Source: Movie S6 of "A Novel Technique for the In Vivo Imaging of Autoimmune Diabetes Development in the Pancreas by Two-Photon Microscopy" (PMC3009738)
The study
The authors surgically expose the pancreatic tail of living, anaesthetised mice and film immune cells, islets and blood vessels by two-photon microscopy.

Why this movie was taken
It shows dendritic cells during diabetes induction; a companion movie shows the normal pancreas. Dendritic cells carry CD11c-eYFP (shown green in the left panel, yellow in the middle and right). The reporter was bred to mice with GFP and a viral antigen (GP) in beta cells; how GFP is displayed here is not stated. Diabetes is induced with antigen-specific P14 splenocytes, peptide/CpG and poly I:C; imaging is on day 7-8. Texas-Red dextran (red), injected during filming, labels vessels. Three panels, one inflamed islet site each, from triplicate experiments. The white arrow (left) is the authors'. Projections of 30 planes, 6 µm apart; 1 min intervals; grid 50 µm. Printed clocks differ: the last frame reads 59, 29 and 14 min, so shorter panels may repeat or hold.

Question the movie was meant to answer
How are dendritic cells distributed around inflamed islets, and how, if at all, do they move?

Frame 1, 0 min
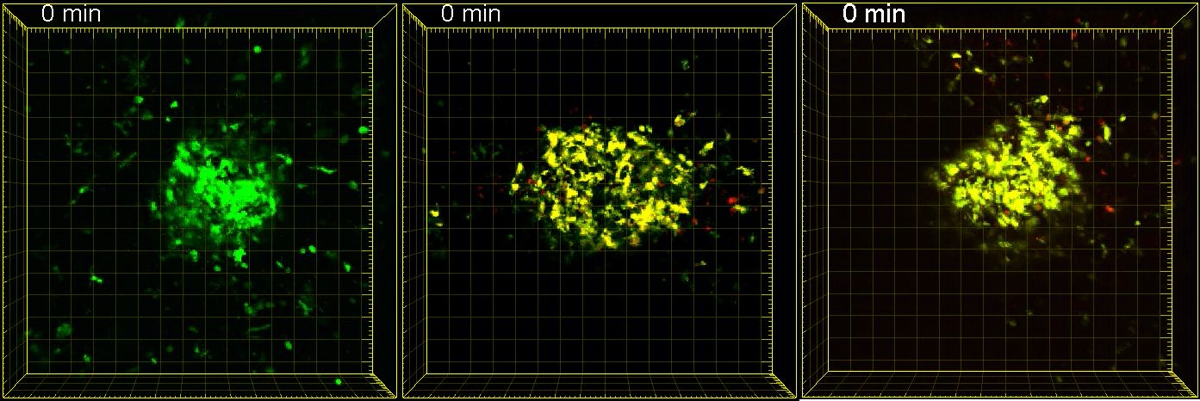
The system is a pancreatic islet under autoimmune attack in a living mouse. Islets are endocrine clusters of mostly insulin-secreting beta cells, fed by dense capillaries and set in exocrine tissue. Sparse CD11c-positive cells normally reside there and sample antigen; many are macrophages rather than classical dendritic cells (PMC5938291), so the reporter covers both. Here the beta cells express the viral antigen GP, which P14 T cells recognise. Peptide/CpG activates those T cells, while poly I:C drives innate and interferon signalling that probably promotes leukocyte recruitment into islets. The movie asks where CD11c-eYFP dendritic cells gather by day 7-8, and whether they crawl, probe in place or stay put.

At the start, dendritic cells appear already massed at all three sites, in dense aggregates roughly 200-350 µm across, the scale of a large islet with its infiltrate. Irregular, touching bodies leave dark gaps, probably occupied by unlabelled endocrine cells, T cells or vessels. Scattered rounded or elongated cells lie in the surrounding tissue, so accumulation is strongly focal. Projection through about 180 µm exaggerates crowding, and beta-cell GFP could contribute to the core signal. Small red spots outline no continuous vessel, so perfusion cannot yet be judged. One frame cannot distinguish recruitment from local proliferation, nor reveal motility.

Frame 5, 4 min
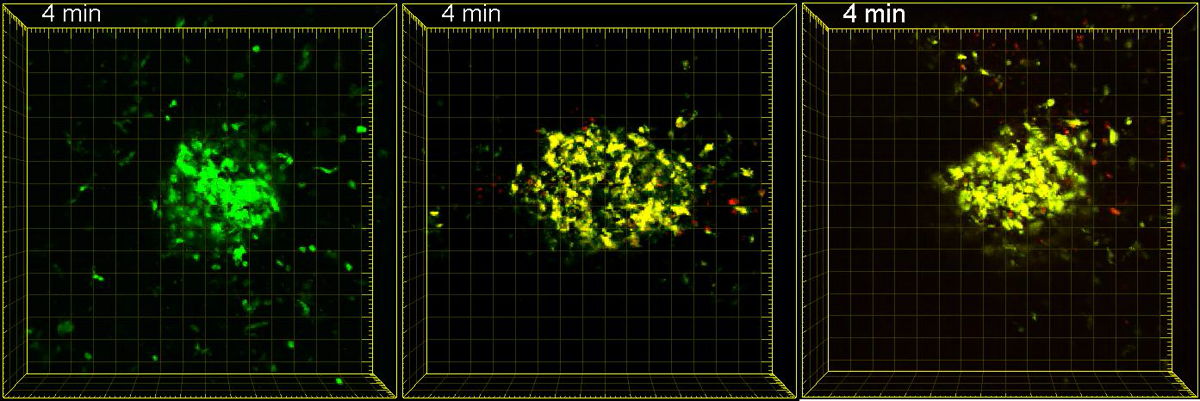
The dendritic cells hold their positions over these four minutes, so the aggregates look like settled populations rather than streams of arriving cells. In the middle site, individual bodies and the dark gaps between them remain recognisable throughout, and the scattered cells around the left islet stay in place. In the right site, the aggregate, its outlying cells and the nearby red spots shift together by roughly 10-15 µm, which is tissue movement rather than crawling. A drift built up over minutes suggests gut motion or settling of the exposed organ more than breathing, which this kind of exteriorised preparation is reported to exclude (PMC4983548).

Small changes in cell outline, such as the cell at the upper edge of the right aggregate becoming more compact, could reflect dendrites extending and retracting, but are too close to the effects of that movement to be sure. Staying in place would suit prolonged contact with T cells, though those are not visible here. Slow migration would need longer to show. Texas-Red dextran still outlines no vessels, so perfusion remains untested.

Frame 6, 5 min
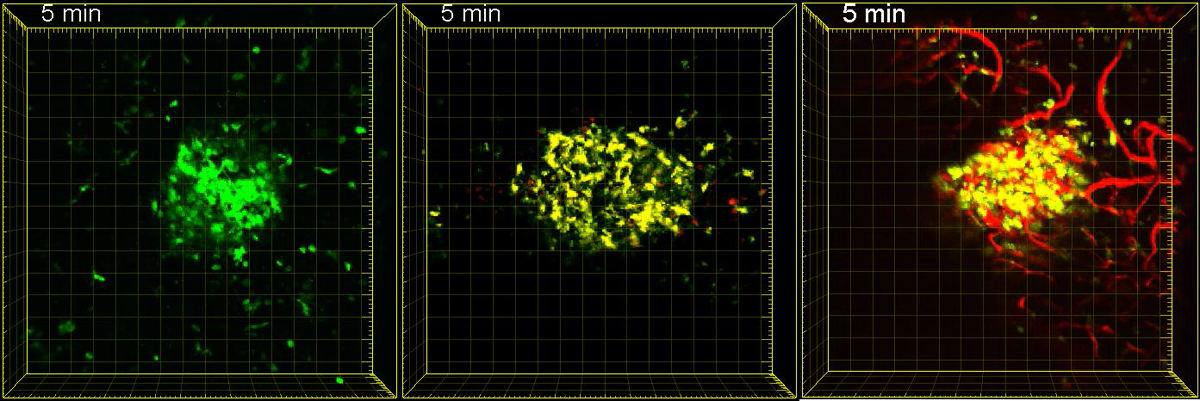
The islet at the right site proves to be perfused: injected Texas-Red dextran reaches it between one scan and the next, carried by the circulation rather than by slow diffusion. The dextran fills branching vessels around the islet, some running up to its edge, and appears among the dendritic cells. Some of the dark gaps noted earlier are therefore probably capillaries, though flow direction and feeding versus draining vessels cannot be told. Vessels outside keep sharp edges, with no obvious leak yet; the broader patches inside could be packed, winding capillaries, dilation or early leakage.

The dendritic cells keep their places as the vessels fill. An elongated cell just outside the aggregate now appears to lie along a vessel, but projection could superimpose them. Such closeness would suit entry from blood or antigen sampling, neither of which is seen. The red spots present before filling were probably autofluorescence. The other two sites show neither dextran-filled vessels nor clear migration.

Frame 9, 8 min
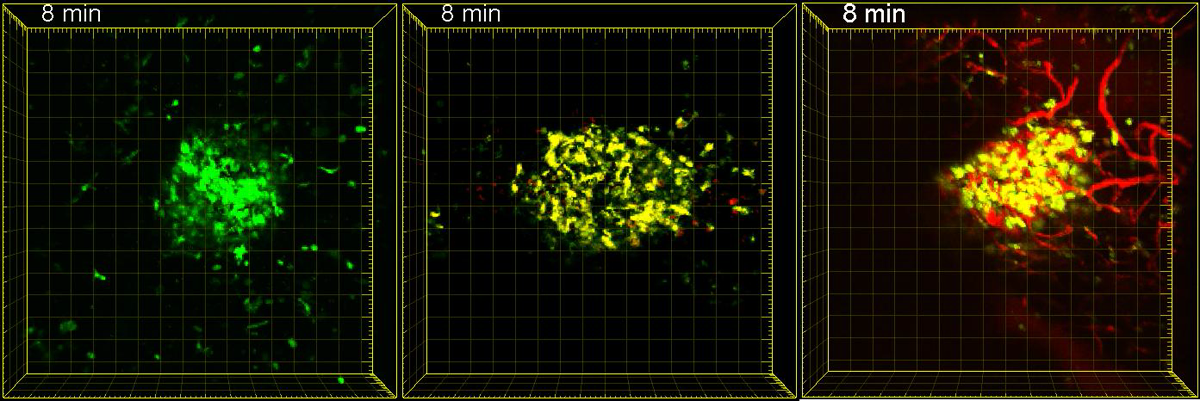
The dextran stays largely inside the blood vessels at the right site over these three minutes, while the dendritic cells hold their places around them. The branches beside the islet keep sharp walls, and the broad patches among the dendritic cells do not spread steadily. This favours packed or dilated capillaries over rapid leakage, though slow leakage is still possible. A faint, diffuse dextran band develops well below the islet; it could be leaked tracer or a large vessel outside the focused depth. The upper arching vessel and several lower vessels fade while neighbours stay bright, more like a tissue shift in depth than clearance from the blood.

The elongated cell beside the long vessel and the rounded cell near the branching one keep their positions, suggesting stable perivascular residence if they truly touch. At the left site, a cell outside the islet lengthens without clearly travelling, possibly extending a dendrite to probe its surroundings. The middle aggregate keeps its arrangement, but in the tissue outside it a small CD11c-eYFP body brightens among dim cells and shifts about 20 µm while those neighbours stay put, probably the start of a crawl.

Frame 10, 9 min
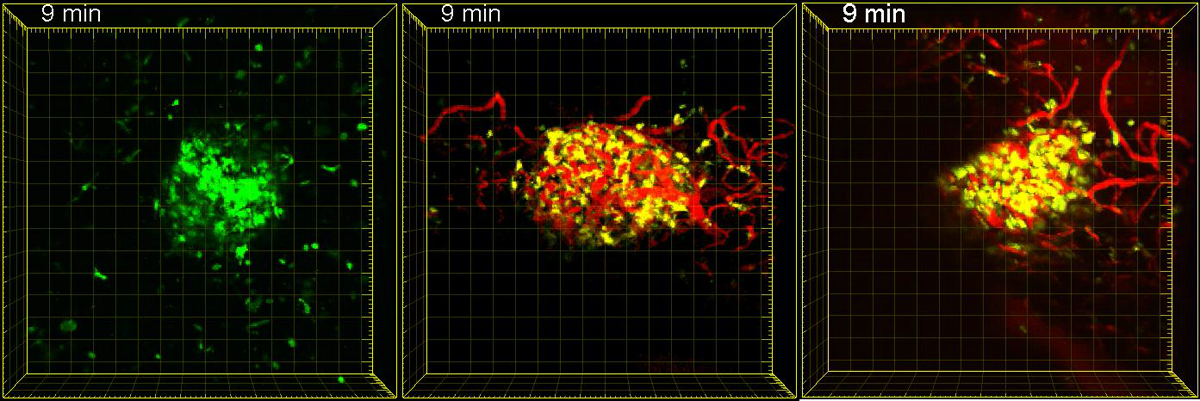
The islet at the middle site now proves to be perfused too, as Texas-Red dextran fills its vessels within one scan, again too fast and far-reaching for diffusion. The dextran runs through many gaps between dendritic cells, which supports the earlier reading that some gaps are blood vessels. Gaps that stay dark probably hold endocrine or unlabelled infiltrating cells.

Inside the islet the dextran forms broad, winding, merging channels, some 20-40 µm across, converging on a trunk at one edge. The exocrine capillaries beside it form slim, open loops. Islets normally have denser, wider capillaries than exocrine tissue; overlapping vessels, inflammatory dilation or early leakage could add to the breadth. Whether the trunk feeds or drains is unclear.

The dendritic cells keep their arrangement as blood tracer arrives, and several outlying cells lie beside vessel loops, probably perivascular. At the right site, dextran among the cells recedes slightly, which does not suggest progressive leakage.

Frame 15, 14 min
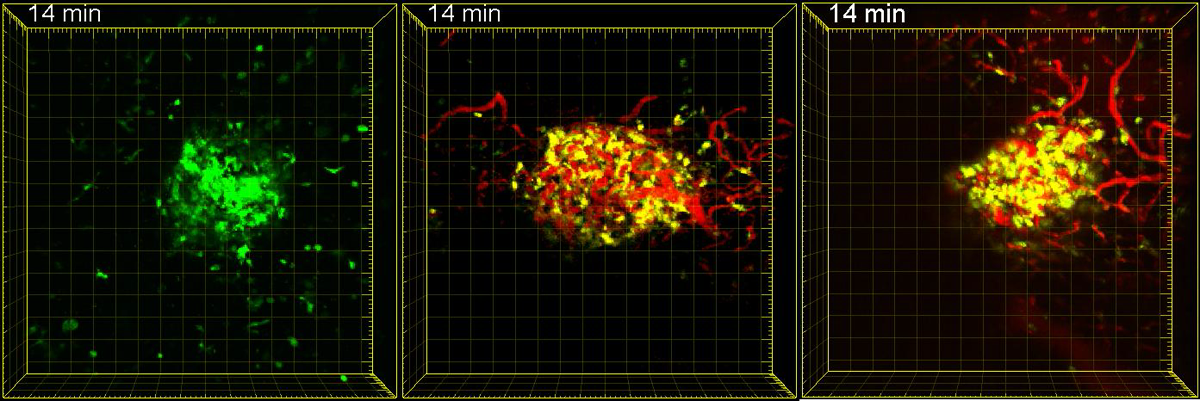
A dendritic cell is crawling through the tissue outside the middle islet, although most cells remain anchored. Its compact CD11c-eYFP body covers about 55 µm in five minutes, heading to the long vessel beside the islet and then turning along it, within about 15 µm in projection. Dim neighbouring cells stay put, so tissue drift cannot explain the roughly 10 µm per minute pace. The path runs outside the vessel's lit lumen, so this looks like crawling in the tissue rather than carriage in blood. The vessel may act as a guide, but no adhesion is reported here.

At the right site, the aggregate, its vessels and the elongated cell beside the long vessel drift sideways together by about 10-20 µm, mostly late in the interval. This is tissue movement, and because cell and vessel keep their spacing, it strengthens the case for stable perivascular residence. The diffuse band below this islet stops growing, which weakens the leaked-tracer interpretation.

At the middle islet, the dextran dims in the exocrine loops and more within the islet, without a halo spreading around it. Dilution of the injected bolus or a shift in depth would explain this better than rapid leakage. At the left site, a slender, angled cell changes outline without clearly travelling, consistent with probing in place.

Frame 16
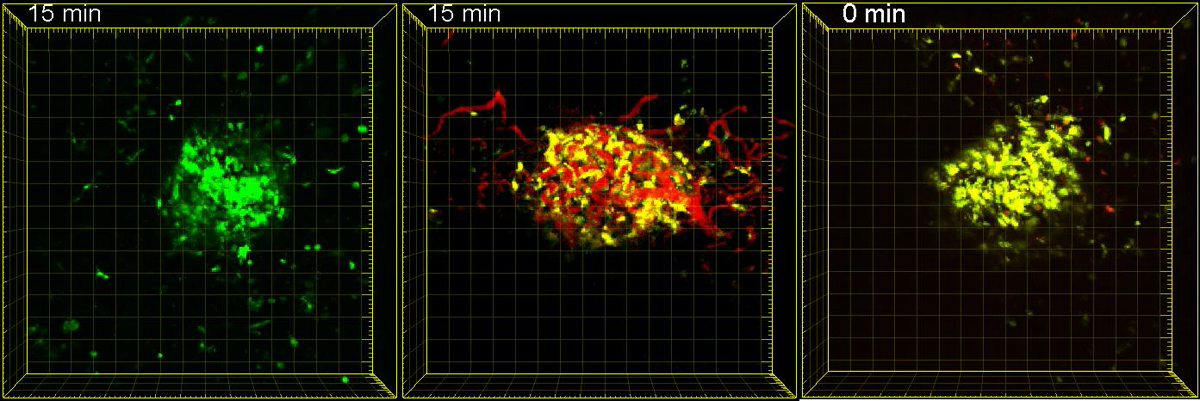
The right site has not lost its blood supply. Its clock has returned to 0 min, so this is the recording before dextran injection played again, and the vanishing vessels say nothing about clearance or perfusion.

The restart does allow a comparison of that islet's dendritic cells across 14 minutes. The elongated perivascular cell and its rounded neighbour keep nearly the same spacing, as do outlying cells on the islet's opposite upper side, although the whole tissue had drifted by roughly 35-45 µm. Small differences of about 10 µm could be tissue deformation or slight crawling. This supports residence in place over sustained migration at that site. Some red spots also recur after filling, supporting autofluorescence.

At the middle islet, the crawling dendritic cell moves another 10-15 µm alongside the long vessel, now only about 10 µm from it in projection. Dextran still fills the islet channels and exocrine loops without a spreading halo, so no rapid leak is evident. Left-site dendritic cells stay put, the angled cell again only changing outline.

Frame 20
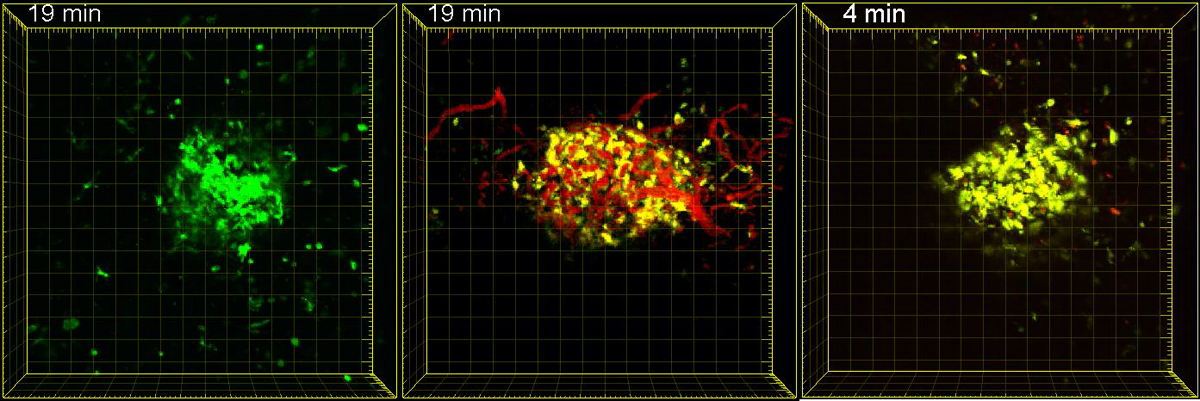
The crawling dendritic cell at the middle islet follows the long vessel for these four minutes and then begins to turn away, covering about 45 µm without approaching the islet. Its compact body keeps roughly 10-20 µm from the vessel in projection. This is sustained migration, but patrol along a vessel or through the stroma fits it better than recruitment into the islet. The great majority of other cells, at both the middle and left islets, can be matched in place from scan to scan, which favours a settled population with a few mobile members.

At the left site, a small, compact CD11c-eYFP body lights up by 19 min in the sparse tissue beyond the upper margin, where only a dim trace was present before. It may have entered the imaged depth or left an unlabelled vessel.

At the middle islet, Texas-Red dextran still fills the winding channels and trunk ten minutes after arrival, with no halo spreading into the exocrine tissue, which argues further against gross leakage. Islet channels, trunk, loops and the long vessel all dim, by roughly 5-20 percent, as falling tracer in the blood or bleaching would produce. The right site is replaying its pre-injection minutes.

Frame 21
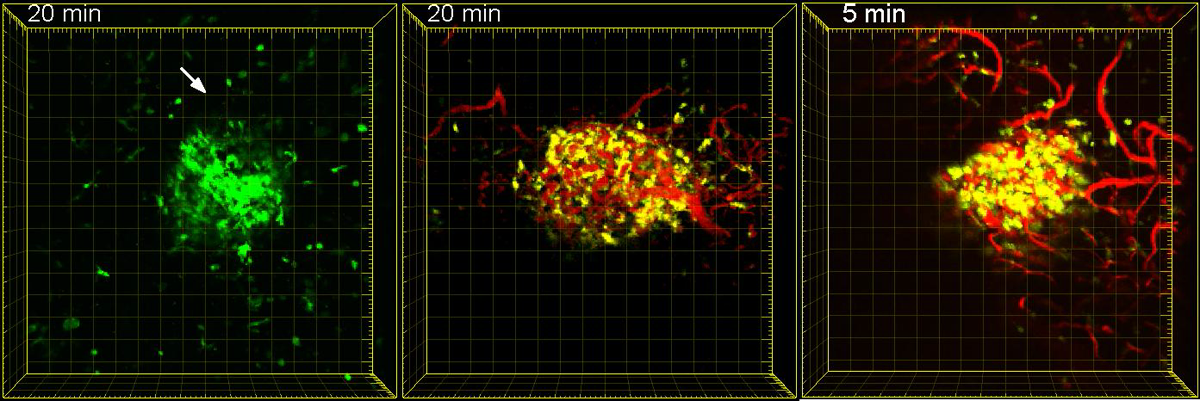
The dendritic cells at the left and middle islets remain mostly settled, but each site has a small, compact body that behaves differently. At the left site, the authors' arrow now points toward the CD11c-eYFP body that has just appeared about 90 µm beyond the islet's upper margin. It brightens over this minute but barely shifts, so it has entered view without yet clearly crawling. At the middle site, the crawling cell leaves the long vessel behind with a step of about 15 µm into the neighbouring tissue, so the vessel did not hold it.

At the middle islet, dextran still fills the winding channels and trunk without a spreading halo, and changes in the slim exocrine segments are near scan-to-scan variation.

The right site is replaying the dextran's arrival, so its sudden filling is not a second injection or restored flow. The rounded and elongated perivascular cells keep their places across the filling, as noted the first time.

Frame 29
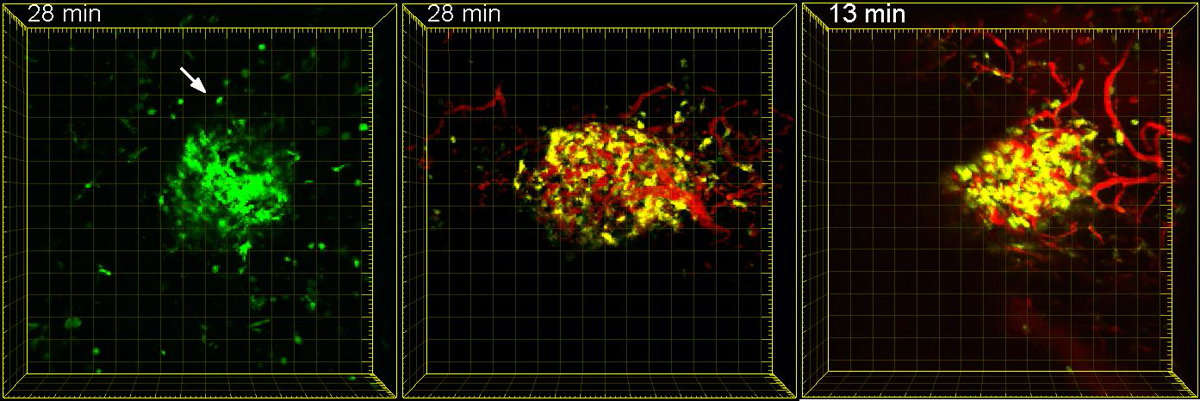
A dendritic cell at the left islet now crawls toward the aggregate. The compact CD11c-eYFP body by the arrow stays nearly still to about 24 min, then covers about 40 µm toward the upper margin by 28 min, visible in every scan. Outlying cells on both sides move only a few micrometres, so drift does not explain it. Its pace of about 10 µm per minute is that of active migration. A second rounded body appears behind it near the same starting place, so an unlabelled vessel or tissue gap may deliver cells there. Islet chemokines could draw them in, but none is measured.

At the middle islet, the earlier crawler moves about 25 µm further from the vessel and then stops at about 23 min, holding still for five minutes. Such switching between crawling and arrest would suit a cell that has met something to adhere to or sample. On the islet's other side, a small body beside a capillary loop edges toward the islet and is no longer separable from the edge cells by 24 min. Nearly all other cells keep their pattern around the winding channels.

Dextran persists there nearly 20 minutes after arrival without a spreading halo, again arguing against gross leakage. The right site is replaying its post-injection minutes.

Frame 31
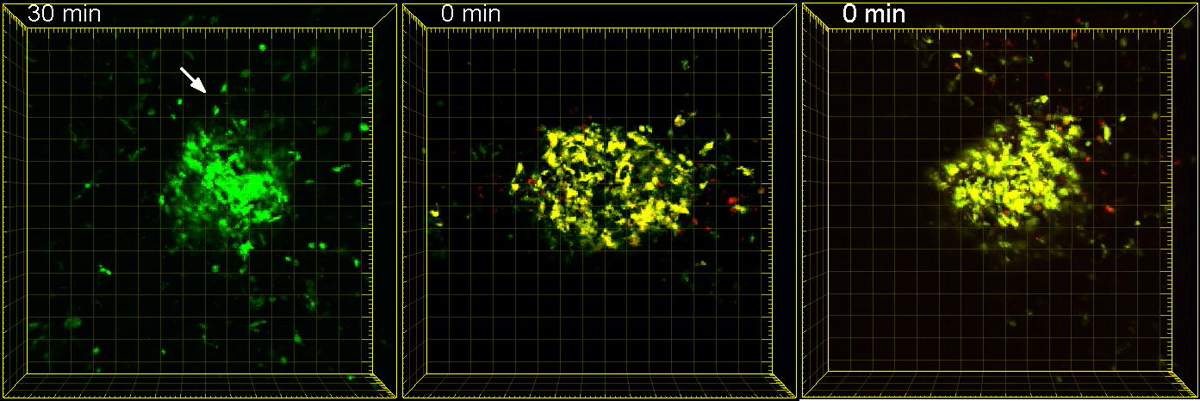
Two dendritic cells at the left islet are crawling toward it one behind the other. The leading CD11c-eYFP body advances about 25 µm over two scans, continuing the path it has followed since about 24 min, and the second advances roughly 10-15 µm along nearly the same line. Nearby outlying cells hold their places, so whole-tissue drift is excluded, and a cell simply entering the imaged depth would not trace so steady a path. About 10 µm per minute is brisk for a tissue dendritic cell. The shared direction would suit guidance by chemokines or by a tissue track, and passage in an unlabelled vessel is less likely at this slow, steady pace; none of these is shown.

The middle panel has now also restarted before dextran injection, so its vanished vessels mean nothing for perfusion. Comparing 29 with 0 min, that islet's edge cells, a ring-like cell group inside it and most outlying cells match closely, supporting residence for nearly all cells over half an hour; the crawler that stopped beyond the long vessel is the clear exception. The right site replays again.

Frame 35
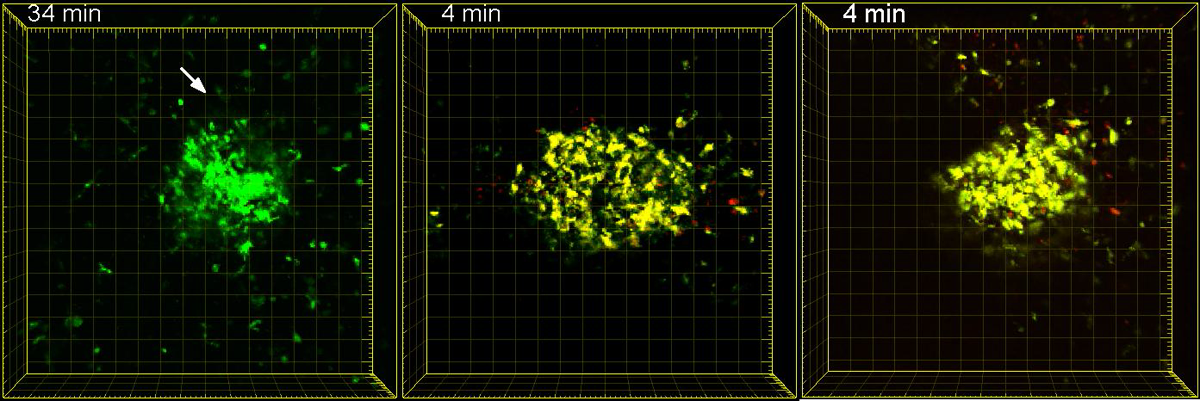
The leading dendritic cell at the left islet reaches the islet's edge. Its CD11c-eYFP body stays bright and distinct as it advances about 35 µm in these four minutes and arrives among the cells of the upper margin. Since about 24 min it has covered roughly 90-100 µm along a nearly straight path, at about 9-10 µm per minute, while its outlying neighbours have stayed put. This is sustained, directed crawling and shows that at least one cell joins the infiltrate during filming. Whether chemokines, tissue fibres or an unlabelled vessel wall guide it is not reported.

The second cell behind it does not follow through: it advances only slightly, stalls, and dims. It may have paused and then slipped out of the imaged depth, or flattened against a structure.

The bright core and the other outlying cells keep their arrangement, so recruitment is of single cells rather than a stream. The middle and right sites are replaying their pre-injection minutes and add no independent evidence on motility or perfusion.

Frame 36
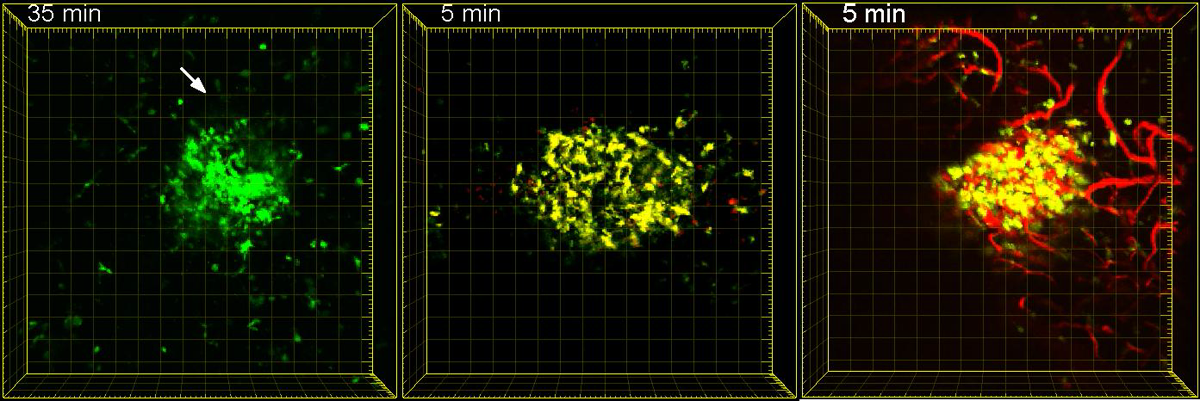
The dendritic cell that crawled to the left islet, the only site still giving new footage, takes a further short step of about 10 µm and now sits among the bodies of the upper margin. It has joined the edge of the infiltrate, where adhesion or contact with unlabelled T cells could hold it, though neither is shown. The cell that followed it is dim and lies slightly farther from the islet than before, so it has not continued inward.

The CD11c-eYFP core and the other outlying cells keep their arrangement, with brightness changes no larger than ordinary scan-to-scan variation. Recruitment here is therefore one or two individuals set against a mostly resident population.

The right site's sudden vessel filling is the same dextran injection replayed, and the middle site is replaying minutes before its own injection. Neither adds evidence on perfusion, leakage or dendritic cell movement.

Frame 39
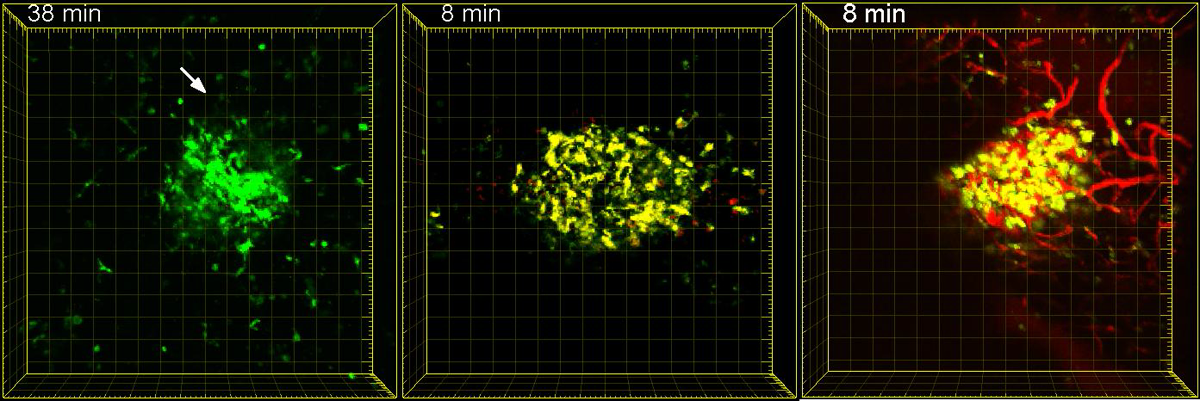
The dendritic cells of the left islet are mostly settled over these three minutes, and the newcomer is now lost among them. It cannot be told apart from neighbouring CD11c-eYFP bodies at the upper margin, some of which vary in brightness and shape, so whether it stopped or moved deeper is unknown. Processes extending and retracting, or slight shifts in depth, could explain those variations.

Beside the arrow, the second body stays very dim and is last seen about 15 µm farther from the islet. It may be retreating, but it fades so far in between that it could be another cell. If the same, its reversal argues against a strong, constant pull toward the islet.

The core keeps its outline and the other outlying cells can be matched from scan to scan. The middle site is replaying minutes before its dextran injection, and the right site the minutes after its own, so the fading upper vessel and diffuse lower band are the events already described.

